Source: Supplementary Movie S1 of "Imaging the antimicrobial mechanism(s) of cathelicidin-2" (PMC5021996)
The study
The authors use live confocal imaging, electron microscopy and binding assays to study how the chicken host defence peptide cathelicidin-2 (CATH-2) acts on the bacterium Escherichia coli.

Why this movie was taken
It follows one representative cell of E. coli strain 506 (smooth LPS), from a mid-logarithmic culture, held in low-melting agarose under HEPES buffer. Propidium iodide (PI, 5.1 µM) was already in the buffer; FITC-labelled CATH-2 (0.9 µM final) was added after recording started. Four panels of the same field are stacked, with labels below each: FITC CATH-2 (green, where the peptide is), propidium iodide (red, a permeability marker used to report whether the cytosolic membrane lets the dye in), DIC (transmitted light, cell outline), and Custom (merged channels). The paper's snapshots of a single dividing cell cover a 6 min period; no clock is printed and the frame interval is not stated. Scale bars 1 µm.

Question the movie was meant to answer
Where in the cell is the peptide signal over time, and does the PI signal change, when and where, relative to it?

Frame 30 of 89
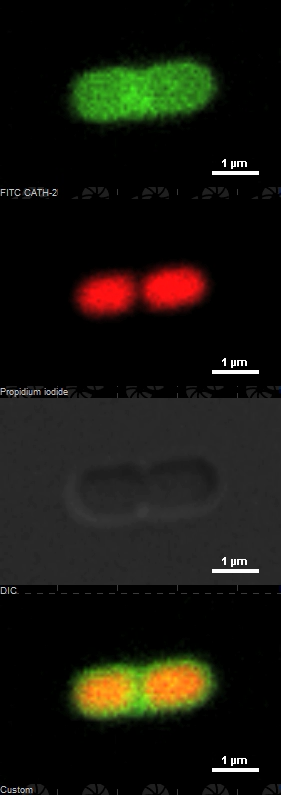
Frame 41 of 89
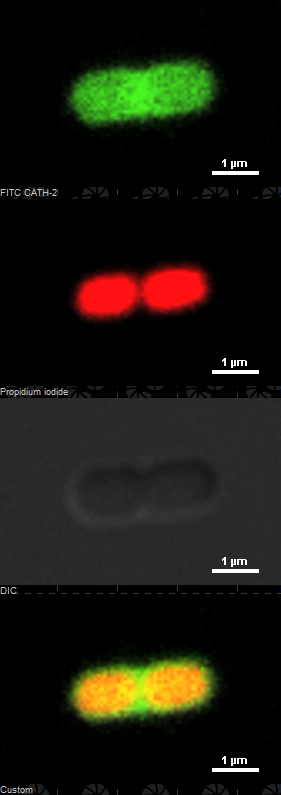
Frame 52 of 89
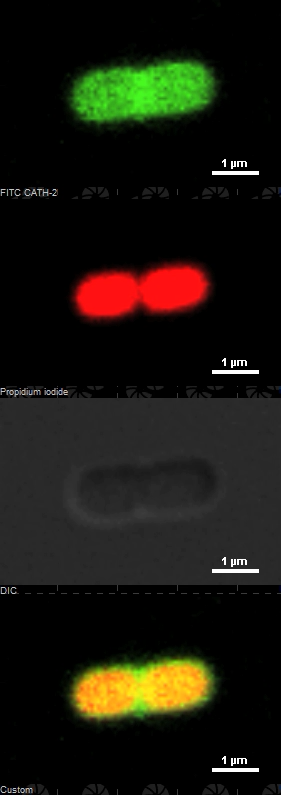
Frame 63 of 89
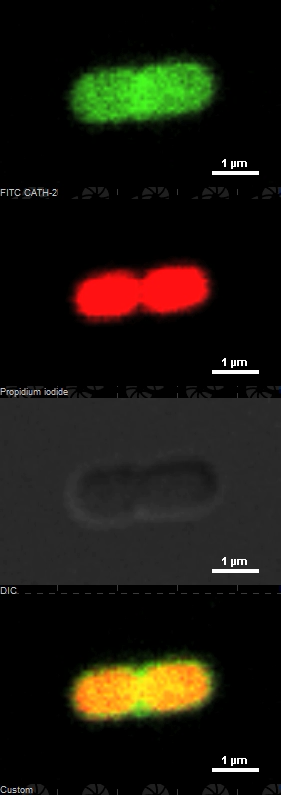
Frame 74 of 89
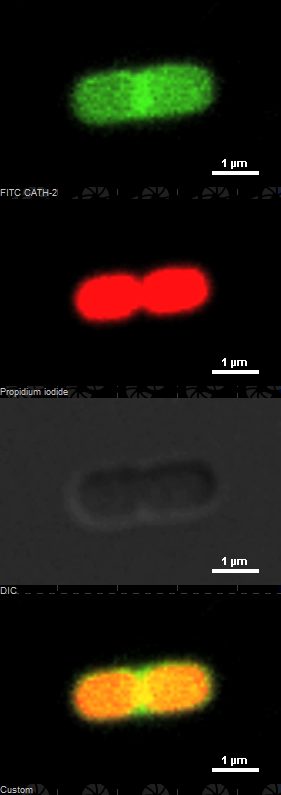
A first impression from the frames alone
Lasting peptide enrichment at midcell that forms only after the breach. Seen: at frames 6-16 the constriction is no brighter than the rest of the rim. From about frame 24 it becomes the brightest FITC site and stays so to the end. Known: septal membranes are rich in cardiolipin, and CATH-2 binds it. Inference: inner-face or septal lipid sites may become reachable only after permeabilisation, or lipid may be rearranged by the peptide. Energy transfer to PI could instead dim the PI-loaded bodies and leave midcell apparently bright. Two closely packed membranes would also add signal.

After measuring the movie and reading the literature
Peptide gathers at midcell, sometimes before detectable leakage
In all five E. coli cells filmed, the antimicrobial peptide ends up brightest at midcell after first coating the whole cell; in three of the five this shows before any leakage dye is visible, so detectable leakage is not always what comes first.

The tests that would settle the cause are missing: there is no PI-free recording, no second label or membrane dye, and no marker for the outer membrane or periplasm. What follows is order in time, in five cells of one field.

In Movie S1 the peptide first outlines a constricted cell, and for over ten frames the constriction is the dimmer part of the outline (0.4-0.8 of the side walls). It overtakes at frames 21-23 and stays at about 1.2-1.4 to frame 89. PI enters the right lobe at 17 and the left at about 21. The observation is confirmed, and FITC saturation or drift does not explain it. Late contrast grows because the lobes fade faster than midcell, not because midcell gains.

The inference that the band needs the breach fails as a rule. Movie S2 holds five cells, one of which is the S1 cell (matching noise, r = 0.82). The band appears in 5 of 5 cells. It precedes displayed PI in 3 of 5, by 4-11 frames (about 16-44 s) depending on thresholds, and follows it in 2 of 5. Two of the three have no visible constriction: one forms a single wall spot, one two opposite wall spots. PI quenching cannot create a band while displayed PI is at background.

Several measurements go against a strong reading. Cell 2 never holds a 15% excess. In cell 0, 5 of 18 off-midcell windows pass the same test, and in cell 3, 1 of 20. In cell 3 the lobe starts filling with peptide as the band forms, and in cell 2 within about three frames, so a small breach could be simultaneous. PI background is clipped to zero, which may hide faint early entry. Cell 1 is the one clean early case.

The best explanation, inferred and at about 50%, is local access to division-site envelope after surface coating, without needing PI-detectable leakage. The double wall and a PI-invisible breach remain open.

The source paper already states higher septal intensity and offers double membrane, septal lipid or protein. Its Fig. 2b,c plots the midcell peak at 121 s and not earlier, although the text calls the binding initial. Fig. 5 and Fig. S5 do not add to it. Elsewhere, labelled LL-37 also coats E. coli and then brightens from the septum, and CATH-2 prefers S. aureus septa and binds cardiolipin. What is left is a modest timing detail in three cells, worth one repeat without PI and with a periplasmic reporter.

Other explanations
(1) A breach exposes inner-face septal lipid (first reader): about 15%. For: order in cells 0 and 4; a breach below the PI display floor is not excluded in cells 2 and 3. Against: 3 of 5 cells band before visible PI; cell 1 also before its interior fills. (2) PI quenching of lobes as sole cause: about 3%. Against: band while displayed PI is at background (cells 1-3), and midcell itself rises from about 26 to over 230 in S1. It may add to late lobe fading, not separable from bleaching since PI saturates. (3) Closely packed double wall, the paper's first explanation: about 22% as main cause. For: the band fills the septal plane in constricted cells. Against: S1 constriction wall stays at 0.4-0.8 of side walls while coated; cells 1-2 have no visible constriction (but a forming septum below DIC resolution is possible). (4) Peptide in the gap between nucleoids: about 10%. For: coincides with the PI gap. Against: wall spots in cells 1 and 2, no matching late polar rise.

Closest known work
Nearest: PMC5021996 (source, opened): same band and explanations; what is left is the order of band and PI per cell. PMC5509375 (passages opened): Rh-LL-37 coats E. coli weakly, then a band grows from the septum, ascribed to periplasmic entry and dequenching; differs in peptide, dye and spreading over minutes. PMC5663982 (same group, S. aureus; passages opened): FITC-CATH-2 prefers the septum, PI follows, and CATH-2 binds cardiolipin; there septal binding is called instant. PMC4894902 (review, passages opened): cecropin A binds dividing E. coli at the septum earlier, cardiolipin suggested. PMC3940911: cardiolipin at E. coli septum and poles. PMC8880245: cecropin A permeabilises the outer membrane at the septum. PMC6338858: LL-37 influx, ribosome-rich cell centre. Left as new: only a small timing detail for CATH-2 in 3 cells.

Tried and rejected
FITC saturation and drift as source. PI bleed into 'PI-negative' cells: slope 0.247 removed; remaining PI within about 0.5 of zero when the bands form (cells 1-3). Treating S2's five cells as all new: rejected. Quenching as sole cause: rejected. Off-midcell control and threshold scan run in a check: lead survives PI thresholds 0.5-10 in cells 1-3, but a 15% band criterion loses cells 0 and 2, and cells 0 and 3 have off-midcell windows passing. Bleaching versus quenching of lobes not separable. No match for search words in PMC5695126, PMC6423055, PMC2685782.

